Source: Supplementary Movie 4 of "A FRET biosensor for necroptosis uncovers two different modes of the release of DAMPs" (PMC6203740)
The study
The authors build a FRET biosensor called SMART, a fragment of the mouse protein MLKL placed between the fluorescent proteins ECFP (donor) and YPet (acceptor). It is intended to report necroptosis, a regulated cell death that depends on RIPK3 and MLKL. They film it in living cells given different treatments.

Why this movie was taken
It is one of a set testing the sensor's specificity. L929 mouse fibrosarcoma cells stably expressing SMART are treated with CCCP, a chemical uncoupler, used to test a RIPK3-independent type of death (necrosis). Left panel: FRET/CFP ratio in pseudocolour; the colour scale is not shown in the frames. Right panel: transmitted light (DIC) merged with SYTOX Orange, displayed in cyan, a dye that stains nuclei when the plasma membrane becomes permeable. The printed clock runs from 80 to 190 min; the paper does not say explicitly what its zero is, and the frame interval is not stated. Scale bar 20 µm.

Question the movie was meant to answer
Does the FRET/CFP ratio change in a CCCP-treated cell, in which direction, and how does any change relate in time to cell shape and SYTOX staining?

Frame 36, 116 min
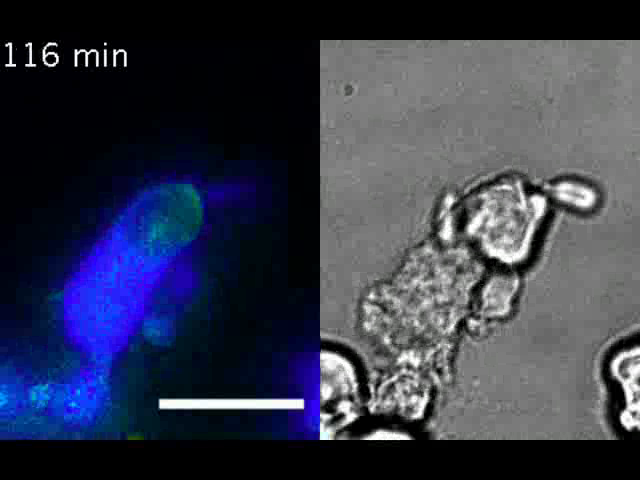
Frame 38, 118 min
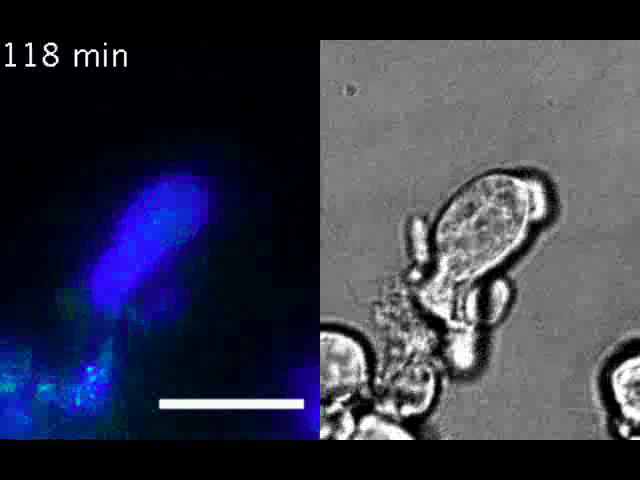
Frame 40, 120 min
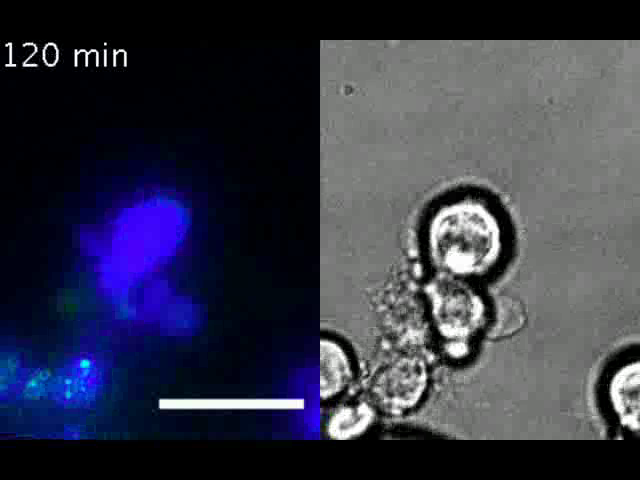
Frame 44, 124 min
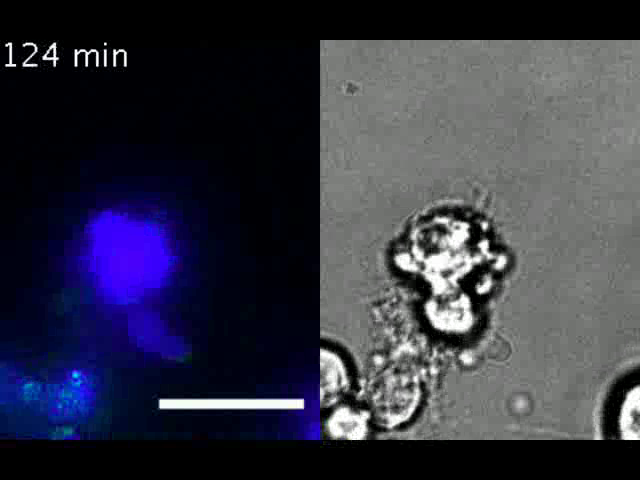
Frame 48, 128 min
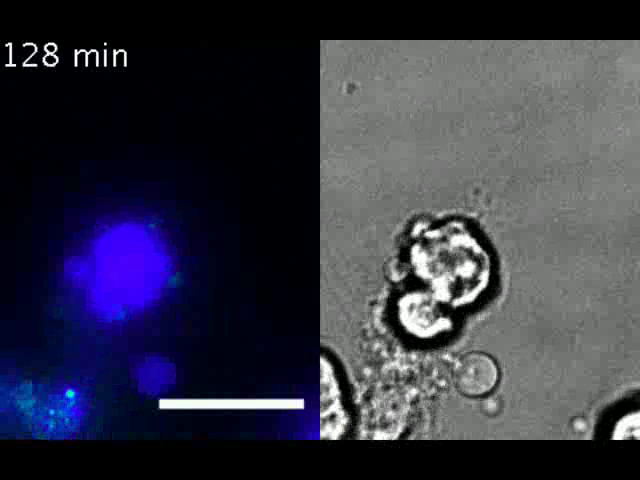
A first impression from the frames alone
The SMART ratio passes through a reversible, cell-wide trough in an intact cell, and the shed vesicle stays at the trough level. Frames: the ratio steps down at 116-120 min as the rear detaches. It is uniform and very low to about 130 min, then recovers from the base and flank through the whole body by 140 min. SYTOX stays excluded until about 180 min. The vesicle, separate or nearly so by 126 min, keeps its low ratio until about 158 min. Inference: the recovery seems to need something the vesicle lacks, such as nucleus, organelles, ion or ATP supply, or release of a granular compartment. It is therefore not drift of the whole recording. Candidates are transient cytosolic acidification, crowding during volume loss, reorganised thickness, organelle autofluorescence, or clipping of the brighter FRET channel while the cell is thick. The flat, textureless look of the trough suits clipping, but the dim vesicle has an equally low ratio, which argues against it. Sustained MLKL-like activation does not predict this trough.

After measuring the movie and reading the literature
Sensor dip in a dying cell, partly display
In one cell poisoned with the uncoupler CCCP, the necroptosis-sensor ratio drops to about the bottom of the colour scale for some 15 minutes around rounding and then rises as the fluorescence shrinks, dims and turns grainy, while one shed fragment stays low; the authors' own graph of this cell already shows the dip, with only a small rebound.

The tests that would settle the cause (raw CFP and FRET channels, a z-stack, a pH or volume sensor, an unresponsive sensor control) cannot be run on this material. What follows rests on one main cell and one vesicle.

The CCCP-treated cell loses ratio slowly while spread, then steps down around rear detachment and rounding. Median hue moves from 204 at 80 min to 230 at 114 min, stays at 251-252 from 122 to 132 min and is back at 224 by 140 min. The shed vesicle stays at 247-251 from 126 to 156 min and loses its fluorescence when it collapses at about 160 min. SYTOX enters the main cell from about 180 min. The observation is confirmed. It does not repeat: the edge cell enters without recovering, and 0 of 3 other movies opened show it.

The colours overstate the reversal. The plateau lies at or near the display floor. Fig. 3g plots what is evidently the same cell: a step of about 0.085, a minimum near 134-136 min and a rebound of about 0.025 before a further fall. The dip is thus in print, uncommented; the text reports only a rapid decrease before SYTOX staining. Plot and movie also disagree after bursting, when the movie turns green while the curve falls.

At 134-140 min more than ratio changes: area falls 32%, displayed brightness 35%, texture nearly doubles, and bright granules hold the highest ratio. I favour, at about 40%, a smooth low-ratio signal fading or condensing to expose a granular, higher-ratio residue. Brightness loss goes with a higher displayed ratio again at bursting, in the neighbouring debris and in both apoptotic cells of Movie 3. It does not in the vesicle, in the Movie 1 cell, or in this cell before 114 min and during the plateau. So dimming alone is not the cause.

The main rival, about 30%, is optical: a rounded cell partly out of focus with mismatched channels. Texture is lowest around the trough, but it was already low before it, and the cell stays refractile after recovery. A true transient in pH or crowding, about 20%, is possible, although recovery with the protonophore present is not expected. A direct ATP effect on ECFP has the wrong sign for the drop. The vesicle contrast is the only part I did not find in print.

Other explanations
1. OPTICS (about 30%): the rounded cell lies partly out of focus and axial or lateral mismatch between CFP and FRET channels lowers its ratio until it settles. FOR: texture lowest around the trough, returning at exit; violet rims on one side and green on the other before the trough suggest misregistration; the rounded edge cell is violet too. AGAINST: DIC still shows a round, refractile cell after recovery (dark-rim pixels about 3000 throughout), and texture was already low by 114 min without the floor hue. My focus test by edge gradient was inconclusive.

2. TRANSIENT PHYSIOLOGY, acidification or crowding then recovery (about 20%). FOR: CCCP acidifies cytoplasm (PMC4899852, measured in plants) and ECFP and EYFP dim below pH 7.4. AGAINST: recovery with CCCP still present is not expected, and the recovery is patchy. Untested: no pH or volume readout.

3. SIMPLE DILUTION INTO GREENISH BACKGROUND (about 3%): the vesicle at V about 120 stays at hue 247-250, whereas the cell shifts at V 200-250.

4. DIRECT ATP EFFECT ON ECFP (about 2%): in vitro, less ATP raises YFP/CFP (2.57 at 0 mM, 1.64 at 10 mM), wrong sign for the drop.

5. FRET-CHANNEL SATURATION (about 2%): the dim vesicle is equally low. Not directly testable without raw channels.

Other, about 3%.

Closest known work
NEAREST: PMC6203740 (source; passages read, Fig. 3 viewed). Same cell: drop stated, dip and small rebound plotted. Left as new: only the contrast between the cell and one shed vesicle, and the granular change at the rebound.

PMC9722793 (opened, passages): same sensor in mouse cells; ratio 'eventually decreased' in pyroptosis; a decline after necroptosis is attributed to possible sensor release. Same: non-necroptotic fall, signal-loss reasoning. Differs: no reversible trough, no CCCP; there sensor loss is linked to a falling ratio, here to a rising one.

PMC6551708 (opened, passages): commentary; passages returned do not mention CCCP.

PMC2974648 (opened, passages): ATP lowers YFP/CFP in vitro; opposite sign to the drop.

PMC2672938 (opened, passages): ECFP and EYFP both dim below pH 7.4.

PMC4899852 (opened, passages): uncouplers including CCCP acidify cytoplasm; no FRET sensor.

PMC2271053 (opened, passages): comparison of FRET pairs for a cAMP sensor; names pH sensitivity as a concern; no cell death.

PMC4783657 (abstract only): YFP brightness depends on concentration, used as a crowding sensor.

PMC6468510 (abstract only): variable autofluorescence overlaps the FRET channel of CFP-YFP pairs.

No paper returned by my searches describes a transient FRET/CFP trough in CCCP necrosis with a divergent vesicle.

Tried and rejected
Repeated or spliced frames: about two video frames per time point, no break at the event. Whole-recording drift: rejected; vesicle, edge cell and debris follow different courses. Dim-background dilution alone: not supported (vesicle). FRET saturation: unlikely, not directly testable. Direct ATP effect: wrong sign for the drop. Edge-gradient focus test: inconclusive. Automatic vesicle tracking is valid only for frames 46-76; other rows pick up cell or background. Bottom-left neighbour: granules visible before its SYTOX onset at about 138-140 min, but overlapping debris prevents a clean replicate.

